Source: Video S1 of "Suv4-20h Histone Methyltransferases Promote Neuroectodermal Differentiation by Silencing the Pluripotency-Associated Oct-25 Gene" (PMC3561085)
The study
The authors ask what Suv4-20h1 and Suv4-20h2, the enzymes that place di- and trimethyl marks on lysine 20 of histone H4, do in development. They work mainly in Xenopus embryos, and also compare wild-type mouse embryonic stem (ES) cells with ES cells lacking both enzymes (double knockout) as they differentiate in vitro.

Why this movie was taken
It is the wild-type control, paired with a second video of double-knockout cells at the same day. ES cells were taken out of self-renewal conditions, aggregated into embryoid bodies, then replated and left to differentiate; this protocol favours mesendodermal fates. The recording shows live wild-type cells at day 14 of differentiation. Which wild-type line (wt26 or GSES-1) is not stated. No fluorescent marker is described; the image is a single, essentially greyscale panel, bright material on a dark ground, with no labels, clock or scale bar. Microscope mode, magnification, frame interval and real duration are not given.

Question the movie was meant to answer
What do wild-type cells look like and how do they behave at this stage of differentiation, as a reference for the knockout cells?

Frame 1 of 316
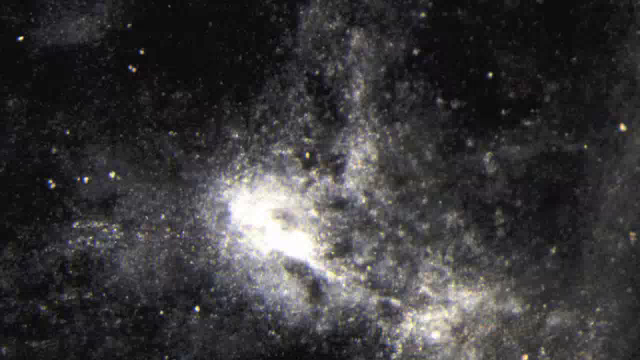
These wild-type mouse ES cells have spent fourteen days outside self-renewal conditions, first aggregating into an embryoid body and then spreading from it after replating. The culture now looks like a heterogeneous outgrowth: a dense, strongly scattering mass, probably the multilayered core of a replated body or a thick ridge of tissue, continues into thinner strands and a granular sheet that fades into sparsely covered ground. With no marker described, brightness most likely reports light scattered by thick tissue, granules and cell debris, so it cannot identify cell types. The isolated bright specks are probably dead cells or debris, which such cultures commonly shed.

In other ES cell work, cells in embryoid bodies signal to one another and pass through a primitive-streak-like state into mesoderm and endoderm. By about this age, some mesoderm has often become cardiomyocytes, whose calcium-driven sarcomere contractions spread through gap junctions and make patches of tissue beat. Suv4-20h enzymes, intact here, methylate H4K20; the comparison with knockout cells asks whether exit from pluripotency and differentiation need them. The wild-type tissue is therefore the reference for both structure and behaviour. A single frame shows the structure only; rhythmic, coordinated displacement in later frames would be the evidence for working heart muscle.

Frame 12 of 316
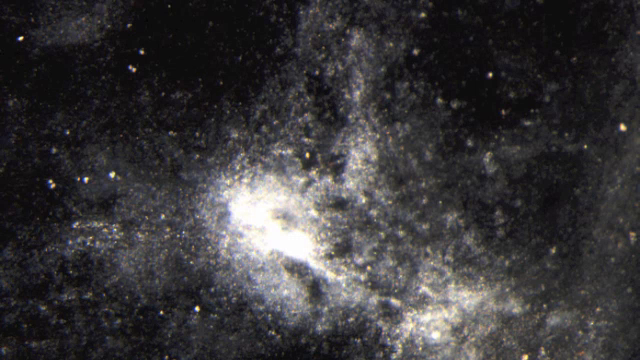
The outgrowth stays mechanically quiet over this stretch: the dense core, the strand running from it and the granular sheet keep their positions and outlines, and no region shortens and recoils. The finer granularity in the thin sheet comes from the video sharpening, so it does not mean that cells have gained granules or moved.

This stillness does not yet argue for or against heart muscle. In other ES cell cultures, young cardiomyocytes rest between beats while a slow pacemaker depolarisation builds toward the next calcium release, and the pauses can last a second or more. If the recording runs at ordinary video rate, which is not stated, these dozen frames would cover less than a second and could fall within such a pause. Non-contractile tissue would look the same. The still outgrowth does give a baseline against which a later twitch should stand out.

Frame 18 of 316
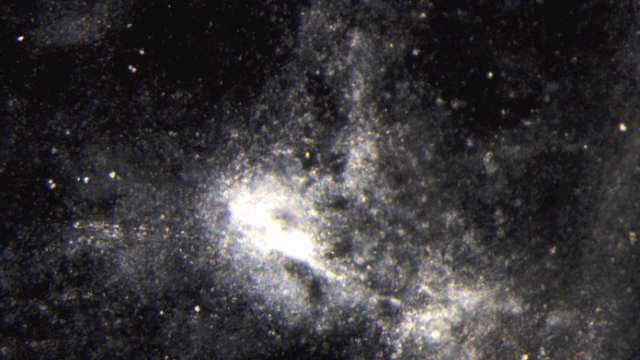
The outgrowth begins to contract in two places. The strand beside the dense core starts by frame 15: its upper and lower parts move toward each other, and the granular tissue beyond it is drawn along. By frame 18 the row of granules in the thin sheet on the other side of the core is shortening too, its two ends closing on a point near its middle. Each patch pulls inward from both sides, so this is active shortening, and neither a shift of the dish nor a flicker of texture would produce it.

Cardiomyocytes are the likely cause. An action potential opens calcium channels, calcium released from stores lets myosin pull on actin, and cells joined by junctions shorten together and drag their passive neighbours. The strand moves slightly first, but the picture renews only every two or three frames, so the order is uncertain. One twitch does not yet show a rhythm, and without a marker the cell type is inferred.

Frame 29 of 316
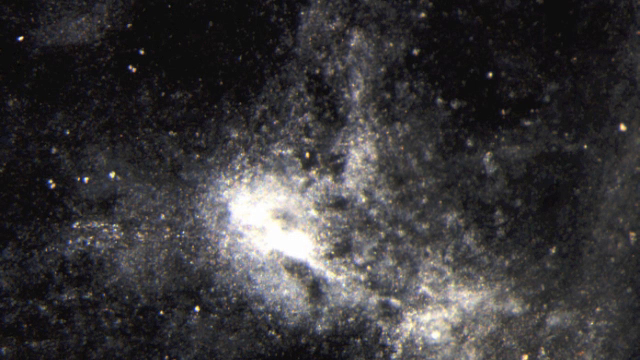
Both patches reach the peak of their twitch near frame 21 and then relax. At the peak the ends of the granular row, and likewise the upper and lower strand, have drawn together by roughly 1 to 2 percent of their separation. By frame 29 most of this is undone and the tissue is settling back to its earlier place. The bright speck in the gap by the strand is carried a little with the strand and returns.

The quick recoil is what muscle should do. As calcium is pumped back into stores and out of the cell, myosin lets go and the stretched surroundings pull the patch back, whereas slow shape change by crawling or spreading cells would not reverse. The whole twitch takes about half a second if this is ordinary video rate, which is not stated, and that would suit a beat of immature heart muscle. The two patches peak together here, so one excitation or two pacemakers firing by chance could explain them.

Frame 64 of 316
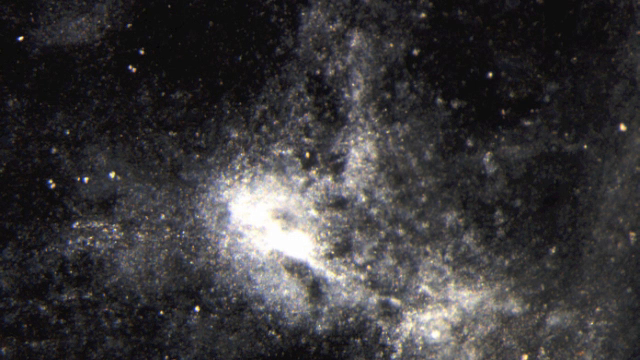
Both patches finish relaxing by about frame 34 and rest, and then the strand contracts again by itself. It starts near frame 59 and is almost fully shortened by frame 64, its upper and lower parts converging and the granular sheet beyond it following, just as in its first beat. The granular row on the other side of the core stays still.

The strand's starts are about 44 frames apart, or 1.5 seconds if this is ordinary video rate. Such a rest suits spontaneous pacing: in cardiomyocytes with pacemaker activity, membrane current and calcium leaking from stores bring the voltage slowly to threshold, and the next action potential follows. The row's silence shows that excitation in the strand does not reach it on this beat, or fails to trigger it. Either the two patches have separate pacemakers, or a path between them has failed or slowed. The dense core lies between them and may contain few coupled muscle cells.

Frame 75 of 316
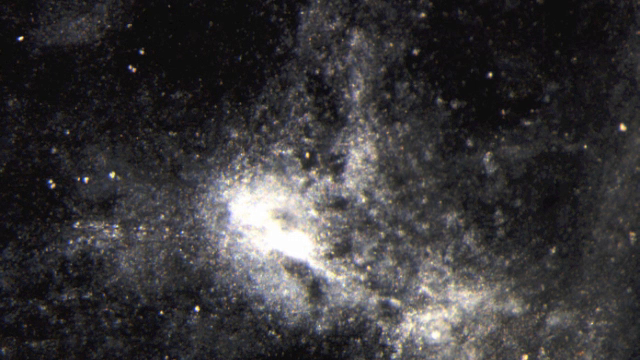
The strand completes its second beat and the granular row begins its own. The strand is shortest near frame 67 and nearly back at rest length by frame 75. As it relaxes, the row on the other side of the core starts to shorten at about frame 73, and by frame 75 its ends have already made most of their approach.

The row therefore starts about 14 frames after the strand this time, while the two moved almost together on the first beat. A single pacemaker feeding both through a fixed path would give a constant lag, so two pacemakers running at different rates fit better, although a changing conduction delay is still possible. Within each patch the cells shorten as one, as expected if gap junctions pass the action potential from cell to cell. In other mouse ES cultures, separate beating foci commonly form where cardiac mesoderm has differentiated.

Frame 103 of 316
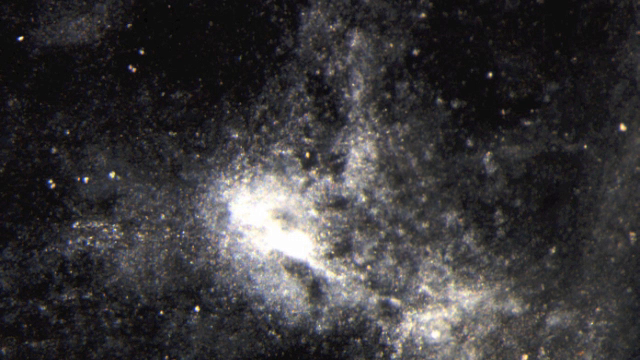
The granular row completes its second beat, and the strand then starts its third. The row is shortest near frame 78, with its ends drawn toward its middle, and it is back at rest by about frame 89. The isolated specks beside it and the near edge of the core are tugged slightly toward it and return, so the row is mechanically attached to its neighbours. After a short rest of the whole outgrowth, the strand begins to shorten near frame 97 and is close to its peak at frame 103, while the row stays still.

The row's two peaks are about 57 frames apart, whereas the strand has waited only about 38 frames between starts. The strand is therefore the faster pacer so far, and its interval is somewhat irregular, as is common in immature cardiomyocytes. Its beat again fails to excite the row, which may still be too poorly coupled to respond.

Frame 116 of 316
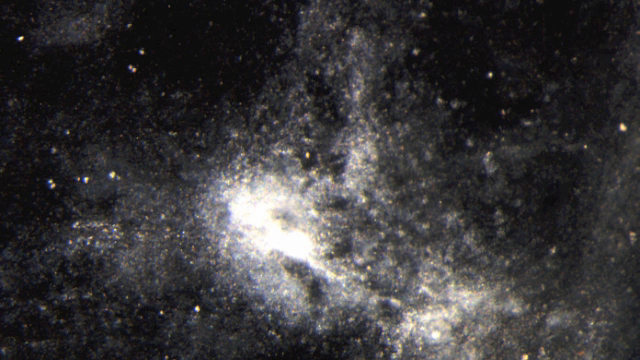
The strand finishes its third beat while the granular row stays at rest. The strand is shortest near frame 106, with the sheet beyond it and the speck at its foot pulled along, and by frame 116 it has recoiled almost fully. The extent of shortening matches its first two beats.

That constant size suggests that each action potential recruits the same group of cells, as a well-coupled patch would. Peaks at about frames 21, 67 and 106 give intervals of 46 and 39 frames, or about 1.3 to 1.5 seconds at an assumed ordinary video rate. The row makes no movement during or after this beat, so the strand's excitation is not simply reaching it late. Two independent pacemakers now explain the pattern better than one pacemaker with a delayed path.

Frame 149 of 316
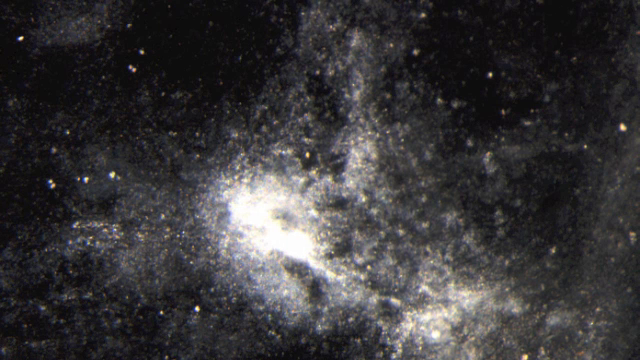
The granular row beats a third time, now entirely alone. It starts at about frame 122, is shortest near frame 127 and is back at rest by about frame 138, while the strand lies still. The isolated specks and the core edge beside the row are drawn slightly toward it and return, by roughly a tenth to a sixth of the row's own shortening, which is what passive attached tissue should do. Near frame 146 the strand begins its fourth beat and has made most of its shortening by frame 149, with the row at rest.

Each patch can now be seen firing without the other, so excitation is blocked, or never conducted, in both directions across the core. Fibroblast-like or epithelial cells between them would be expected to carry current poorly compared with cardiomyocytes joined by plentiful gap junctions. The pull of one patch on the far tissue is also evidently too weak to trigger the other.

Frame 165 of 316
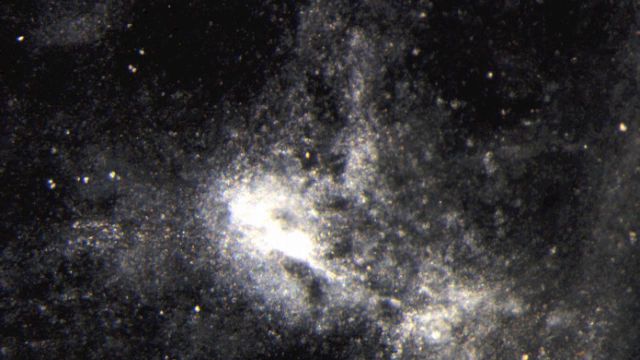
The strand completes its fourth beat. It is shortest near frame 152, its upper and lower parts drawn together and the sheet beyond it following, and it is back near rest length by about frame 162. The granular row does not move throughout.

The strand's peak comes about 46 frames after the last one, so its rhythm is steady enough to suggest a pacemaker within or near the strand. The shortening is rapid and the recoil a little slower, in keeping with calcium arriving abruptly through channels and stores but being cleared by pumps and exchangers over a longer time. Stretched neighbouring tissue supplies the restoring force. The resting row shows again that this contraction stays confined to the tissue on its own side of the core.

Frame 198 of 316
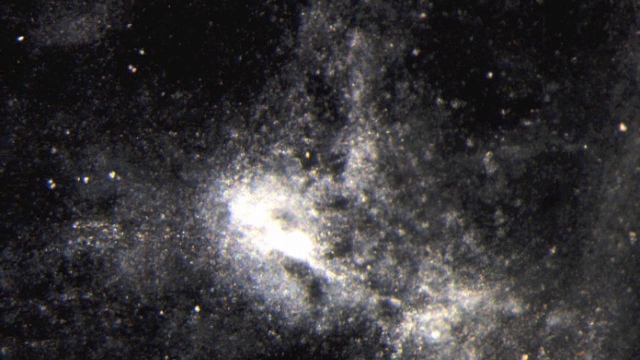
The granular row beats a fourth time, and the strand follows with its fifth beat. The row starts near frame 176, stays close to its shortest length from frame 179 to 182, and is back at rest by about frame 190. The strand is still during this beat, then begins to shorten between frames 192 and 195 and is near its peak at frame 198.

The row's peaks so far fall about 49 to 57 frames apart, the strand's about 39 to 46, so each keeps its own pace with some variation from beat to beat. At an assumed ordinary video rate this is near 35 and 40 beats per minute. Wild-type beating foci in other mouse ES cultures ran at about 50 per minute on days 11 to 12 and 60 to 70 by days 15 to 16 [PMC5744947], so these would be slow but plausible; culture temperature and the true frame rate could account for the gap. The inward movement, recoil and rhythm together point to heart muscle, though no marker confirms it.

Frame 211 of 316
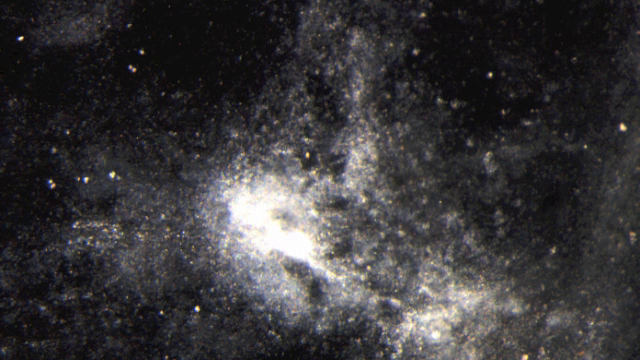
The strand completes its fifth beat while the granular row rests. The strand is shortest near frame 201 and has recoiled by frame 211, and the sheet beyond it and the speck at its foot move with it and return. Its shortening is as large as in earlier beats, so the cells show no sign of fatigue or failing recruitment.

The row remains relaxed, with its membrane presumably drifting back toward threshold after its beat near frame 181. The strand's latest interval is about 49 frames, its longest so far but still shorter than most of the row's. Slow drift of two unequal rhythms past one another makes the patches sometimes close together and sometimes far apart, and here they are well separated.

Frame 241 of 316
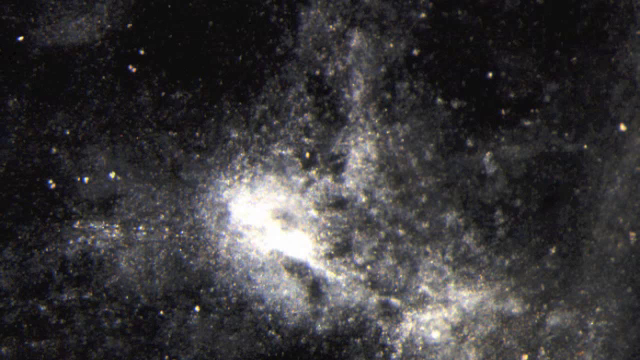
The whole outgrowth rests from about frame 214 to 236, and then both patches contract almost together. By frame 239 the ends of the granular row are closing on its middle and the strand is shortening too; by frame 241 each has made most of its movement. The picture is recompressed at the same moment, but opposite ends of each patch move toward each other, as they did in earlier beats, so the contraction itself is real.

This is the first near-coincidence since their first beat. The simplest reading is that the two rhythms have drifted back into step: the row waited longer than before, about 63 frames between starts, while the strand kept to about 44. Brief coupling across the core remains possible. Here the row is slightly further along than the strand, whereas in the first beat the strand seemed ahead, and a changing order fits two pacemakers better than one driving the other.

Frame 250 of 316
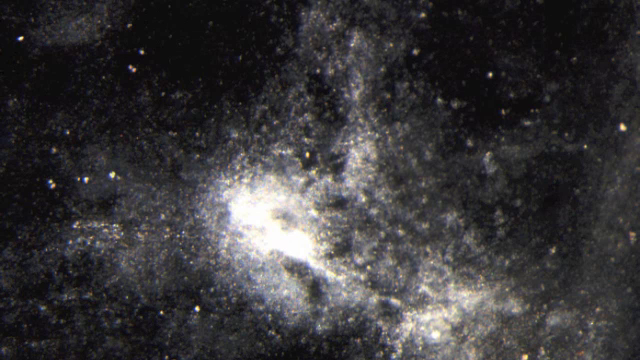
Both patches peak near frames 244 to 245 and relax, but not at the same pace. The granular row has almost fully recoiled by frame 250, while the strand still holds more than half of its shortening. The sheet beyond the strand is also still on its way back.

In cardiomyocytes, relaxation follows as calcium is pumped into stores and expelled, myosin lets go, and stretched surroundings pull the tissue back. Since the two beats began almost together, the strand's later return means its contraction lasts longer. Its cells may have a longer action potential or clear calcium more slowly, or the larger mass of tissue it pulls may resist it differently. Movement alone cannot separate these. The difference in duration is another sign that these are two distinct groups of contracting cells.

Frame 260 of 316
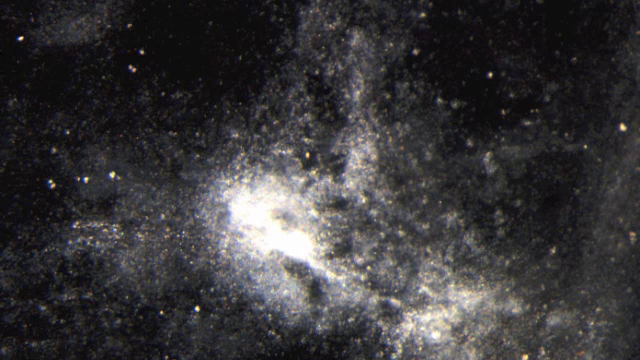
The strand finishes relaxing and the whole outgrowth comes to rest. It gives up the last of its shortening by about frame 257, after the granular row, which was back by about frame 253 to 255. By frame 260 both patches and the tissue they had pulled lie where they rested before the beat.

The exact return shows that the tissue between and around the muscle behaves elastically over a beat: neither patch has torn free or crept. Cytosolic calcium in the contracting cells should now be low and their pacemaker cells starting another slow drift toward threshold. There is no immediate second twitch in either patch, so these are single, spaced beats and not bursts. With both starting from nearly the same moment, the faster strand should reach threshold first if each keeps its own pace.

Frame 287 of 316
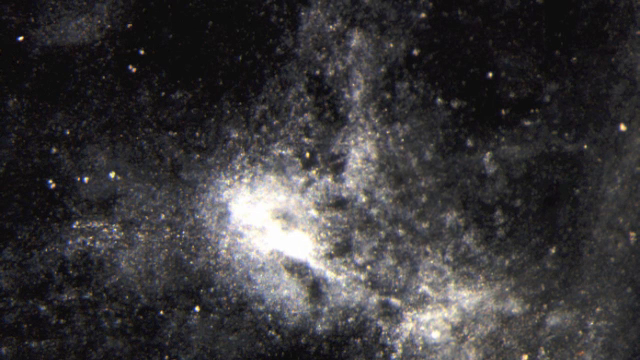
The strand starts its seventh beat, alone and ahead of the granular row. Both patches rest through frame 283; the strand begins to shorten at about frame 285 and has made most of its movement by frame 287, its lower part rising toward its upper part and the sheet beyond it following. The row stays still.

The strand has waited about 46 frames since its last start, close to its usual interval. The two patches last fired nearly together, and the faster one has now come round first, as separate pacemakers should do. If a common trigger had driven the previous beat through a working connection, the row would be expected to fire now as well. The connection between them is therefore absent or unreliable, most likely because the tissue at the core lacks a continuous chain of coupled cardiomyocytes.

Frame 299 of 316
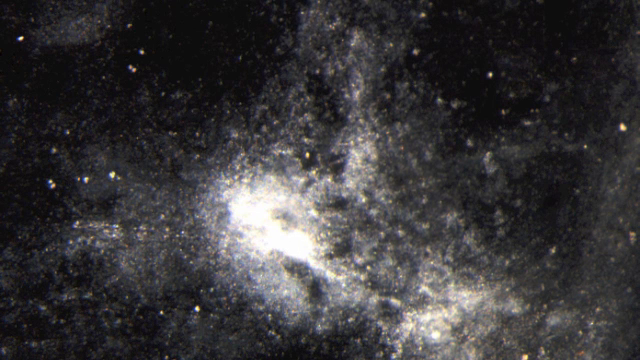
The strand completes most of its seventh beat, and the granular row begins its sixth. The strand is shortest near frame 290 and by frame 299 has recoiled by about three quarters. The row stays at rest through frame 296, and by frame 299 its ends have moved about halfway toward each other.

The row starts about 14 frames after the strand, having fired nearly together with it one beat earlier. This repeats the slip seen after their first shared beat, when the row also came about 14 frames late, and it supports two rhythms of unequal period. The row's interval is again long, about 60 frames between starts, close to its previous one and longer than its first three. Pacemaker intervals in immature cardiomyocytes vary with how fast calcium refills the stores and which membrane currents bring the cell to threshold, but nothing here reports which of these has changed.

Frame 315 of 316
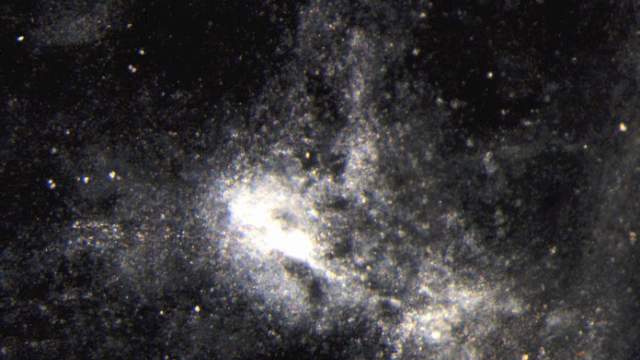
The granular row completes its sixth beat and the outgrowth ends the movie at rest. The row is shortest near frame 304 and has recoiled by about frame 312, while the strand gives up the last of its shortening by about frame 304 and does not fire again before the end.

Over the recording the strand beats seven times, about every 45 frames, and the row six times, about every 57, each returning to the same resting position. At an assumed ordinary video rate these are about 40 and 32 beats per minute. Rhythm, inward pull from both sides, quick recoil and passive tugging of neighbours together make cardiomyocytes much the likeliest source. Twitching skeletal muscle cells are less likely to give such even, coordinated beats, and a sarcomere marker would settle it. These wild-type cells have therefore probably gone through mesoderm to working heart muscle by day 14, in at least two patches with separate pacemakers.

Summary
These wild-type ES cells, fourteen days out of self-renewal, have formed an uneven outgrowth: a thick, strongly scattering core, probably the multilayered remains of an embryoid body, continues into strands and thin granular sheets. Two parts of it beat. The strand beside the core shortens seven times, peaking near frames 21, 67, 106, 152, 201, 244 and 290. A granular row in the sheet on the other side shortens six times, near frames 21, 78, 127, 181, 244 and 304. In each patch opposite ends converge by roughly 1 to 2 percent, drag attached neighbours a little, and recoil to the same resting place.

This is what cardiomyocytes do: a pacemaker reaches threshold, calcium release lets myosin pull, coupled cells shorten together, and elastic tissue restores them as calcium is cleared. The strand beats about every 45 frames and the row about every 57, roughly 40 and 32 per minute if this is ordinary video rate, which is not stated. Each often fires alone, so they probably have separate pacemakers with no reliable conduction across the core.

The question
The movie answers it for behaviour and gross appearance. Wild-type cells at day 14 form a heterogeneous outgrowth with core, strands and thin sheets, and contract spontaneously and rhythmically in at least two places, clear from frame 15 onward. Heart muscle is strongly inferred, since no marker is shown. In the paired double-knockout recording the tissue stays still over a similar number of frames, as its caption also states, which fits a need for Suv4-20h in reaching this state. One field of each genotype cannot show how often either beats, nor whether knockout cells lack cardiomyocytes or only lack working ones. Migration and division could not be judged over such a short recording, if it is real time.

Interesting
1. The two patches fire nearly together near frames 21 and 244, and otherwise drift apart, with the row starting about 14 frames after the strand on the next beat each time. Independent pacemakers are the likely cause, with fair confidence; weak coupling that sometimes helps them coincide is not excluded. Calcium imaging of both patches, longer recording, cutting the tissue between them and connexin-43 staining would test it.

2. The strand stays shortened slightly longer than the row, most clearly when both beat near frame 244: by frame 250 the row is nearly relaxed and the strand is not. Longer action potentials, slower calcium clearance or a heavier mechanical load could explain this. Confidence is moderate for the difference, because the picture renews only every two or three frames, and low for the cause. Voltage and calcium dyes would separate them.

3. The beats arise in the strand and the thin sheet, while the core edge is only tugged along, so muscle may have formed mainly outside the core. Confidence is low, because much of the core is too bright to reveal weak movement. Troponin, Oct4 and Sox17 staining mapped with H4K20 methylation would show what each region became. In other work, ES cells lacking SUV4-20H2 or both enzymes differentiated late [PMC9102147], so following knockout cultures beyond day 14 would tell delay from failure.

